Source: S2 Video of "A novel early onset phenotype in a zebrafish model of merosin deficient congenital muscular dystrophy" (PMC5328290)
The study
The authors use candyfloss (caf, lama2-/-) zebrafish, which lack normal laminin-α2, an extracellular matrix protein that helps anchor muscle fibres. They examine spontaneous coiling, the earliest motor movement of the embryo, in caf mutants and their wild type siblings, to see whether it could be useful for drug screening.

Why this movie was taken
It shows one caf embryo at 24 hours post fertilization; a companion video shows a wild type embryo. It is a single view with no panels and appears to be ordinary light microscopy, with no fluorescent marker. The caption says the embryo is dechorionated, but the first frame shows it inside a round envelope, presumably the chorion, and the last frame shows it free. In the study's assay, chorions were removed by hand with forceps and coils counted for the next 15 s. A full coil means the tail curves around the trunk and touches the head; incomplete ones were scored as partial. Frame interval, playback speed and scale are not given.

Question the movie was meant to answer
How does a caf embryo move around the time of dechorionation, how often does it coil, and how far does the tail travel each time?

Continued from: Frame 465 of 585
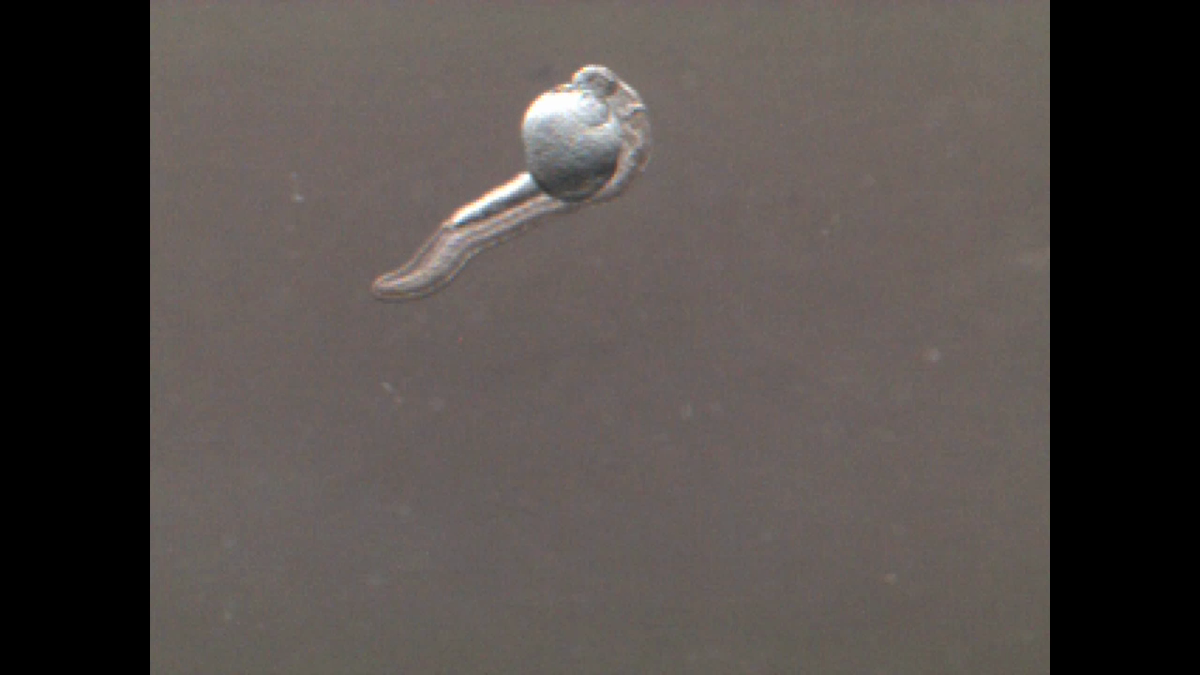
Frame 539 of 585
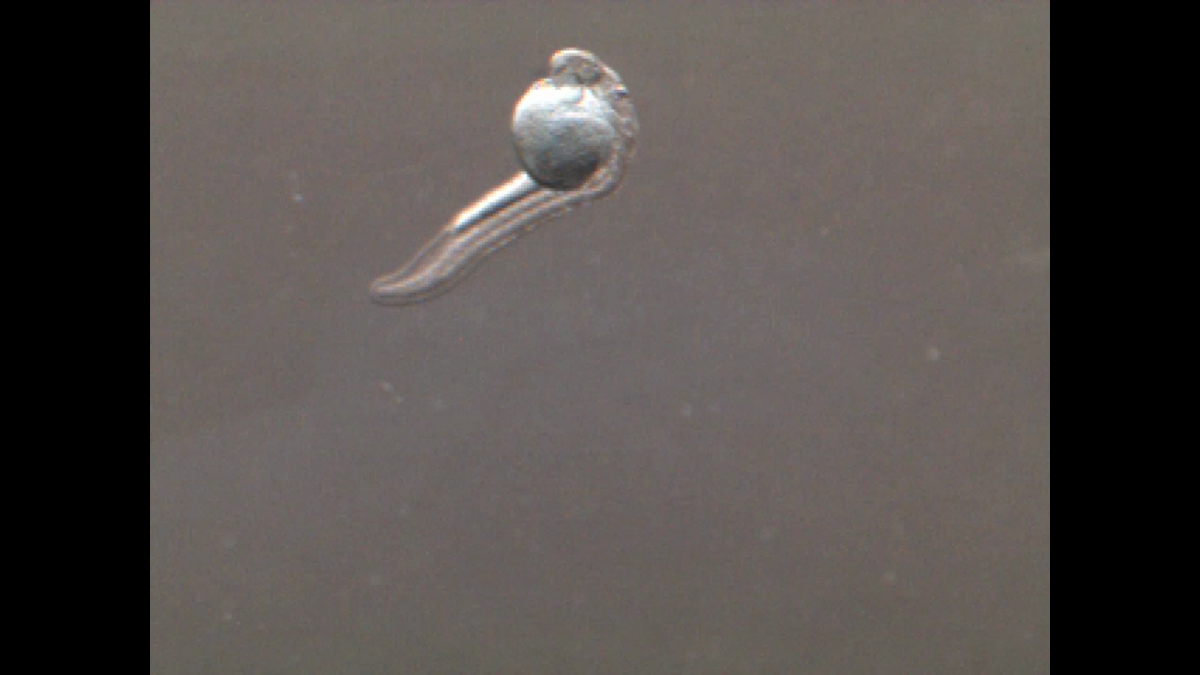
The caf embryo completes no coil here, and the tail never follows the head. The head does not simply come clear of the yolk: after one small, quick turn of the whole body early on, which shows more of the trunk's width, it rocks in and out more than once. The rounded outline that is probably an eye lies over the yolk, becomes less distinct, then overlies it again. The tail stays extended throughout. A coiling twitch should be brief and spread into the tail, so slow rolling of a body resting on its round yolk explains this better, although weak trunk contractions could be nudging it.

The tail's shallow S-shape becomes slightly straighter beyond the yolk extension. Settling or a slight roll could explain that, although slow muscle relaxation is possible.

The motor circuit is probably between bursts strong enough to bend the tail, with the passive stiffness of the notochord and trunk holding this posture. Muscle that is not visibly loaded cannot reveal whether force transmission through laminin-α2-deficient attachments is impaired.

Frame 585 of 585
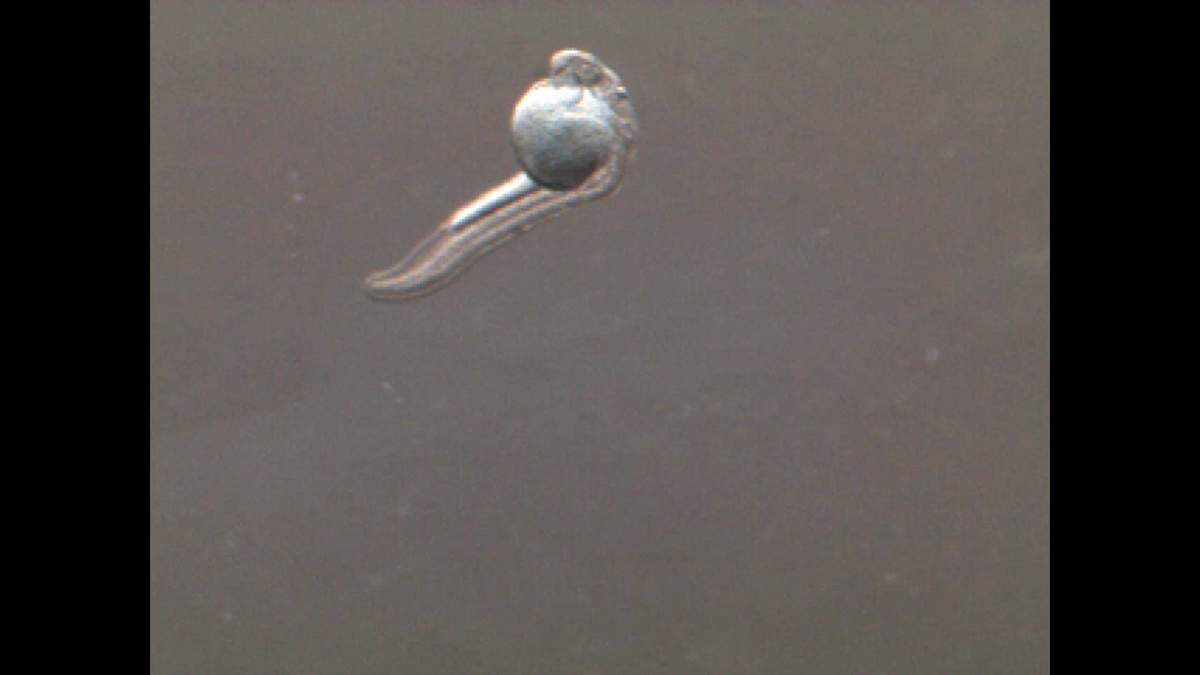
The caf embryo ends the movie with its tail extended and no coil or tail sweep. It is not quite still: the head rolls slowly clear of the yolk, back against it, and out again, while the tail drifts very slightly and keeps its shallow S-shape. Such slow, repeated rolling, without any tail bend, fits a body rocking on its yolk better than coiling, though feeble trunk activity cannot be excluded.

Since coming free, the embryo has made two clear partial bends, a weaker third one and probably a hook of the tail at release, all early, and no full coil: the tail never reaches the head. The companion wild type embryo, also freed with forceps, repeatedly swings its tail around the yolk and brings it alongside the head. The caf circuit and muscle can therefore produce bends, but these are smaller and soon stop. Low circuit drive or poor force transmission without normal laminin-α2 could explain that, and so could variation between individuals or the embryo's side-on posture. One embryo of each genotype without a time scale cannot separate these; coil counts across many are needed.

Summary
In a 24-hour zebrafish embryo, rhythmic firing of spinal neurons excites trunk muscle on one side. Fibres pull on the myosepta, and the tail bends and relaxes. Laminin-α2, lacking in this caf embryo, helps anchor those fibres.

Times are frame numbers because the playback rate is unknown. The embryo stayed folded in its chorion, without a visible coil, through about frame 234, despite forceps contact from about frame 149. The tough coat dented and rebounded. Between frames 235 and 257 the trunk arched and the tail extended, withdrew and returned, probably an active twitch. At frames 278–293 the body slipped past the two grips and the chorion, probably torn, collapsed into a sleeve that squeezed the yolk. The yolk rounded up by about frame 300 and the embryo was free by about frame 313. Its tail hooked and straightened (312–317), then made two clear partial bends (about 324–332 and 339–347) and probably a weaker third (353–364). Afterward the tail stayed extended to frame 585, while the head and body rocked slowly.

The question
The movie answers this in part. After release the caf embryo makes no full coil in any frame. It makes two clear partial bends and probably two lesser ones, all within about 50 frames of coming free, and none in the last 220 or so. In the clear bends the tail tip travels about two thirds of a yolk diameter as projected and stays well short of the head; the side-on posture hides some travel. The earlier twitch in the chorion cannot be scored because forceps hide its peak. The companion wild type embryo, in the 200 or so frames after its release, repeatedly sweeps its tail around the yolk and at least twice brings it alongside the head. The caf embryo therefore bends less far and stops sooner in this pair. No rate per second can be given, and one embryo of each genotype cannot separate weak circuit drive from poor force transmission.

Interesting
1. The bends cluster just after release and then stop. They could be touch-evoked by the handling, or spontaneous bursts followed by a long pause. Confidence that they are active is fairly high; their trigger is unknown. Calibrated touch and longer high-speed imaging, with motor nerve recording in caf and wild type embryos, would separate these.

2. The yolk elongated in the sleeve and rounded up without a visible leak (frames 284–300). Cortical tension and the covering epithelium probably drive the recovery. The recovery is clear, its mechanism is not. Controlled compression, with and without actomyosin inhibitors, would test it.

3. Late in the movie the head rolled repeatedly over the yolk while the tail kept a shallow S-shape (frames 457–585). This could be passive rocking on the round yolk or trunk contractions too weak to reach the tail. Confidence is low. Imaging caf and wild type siblings from two angles, before and after blocking muscle contraction, would show which; labelling fibres and myosepta would show whether attachments are intact this early.

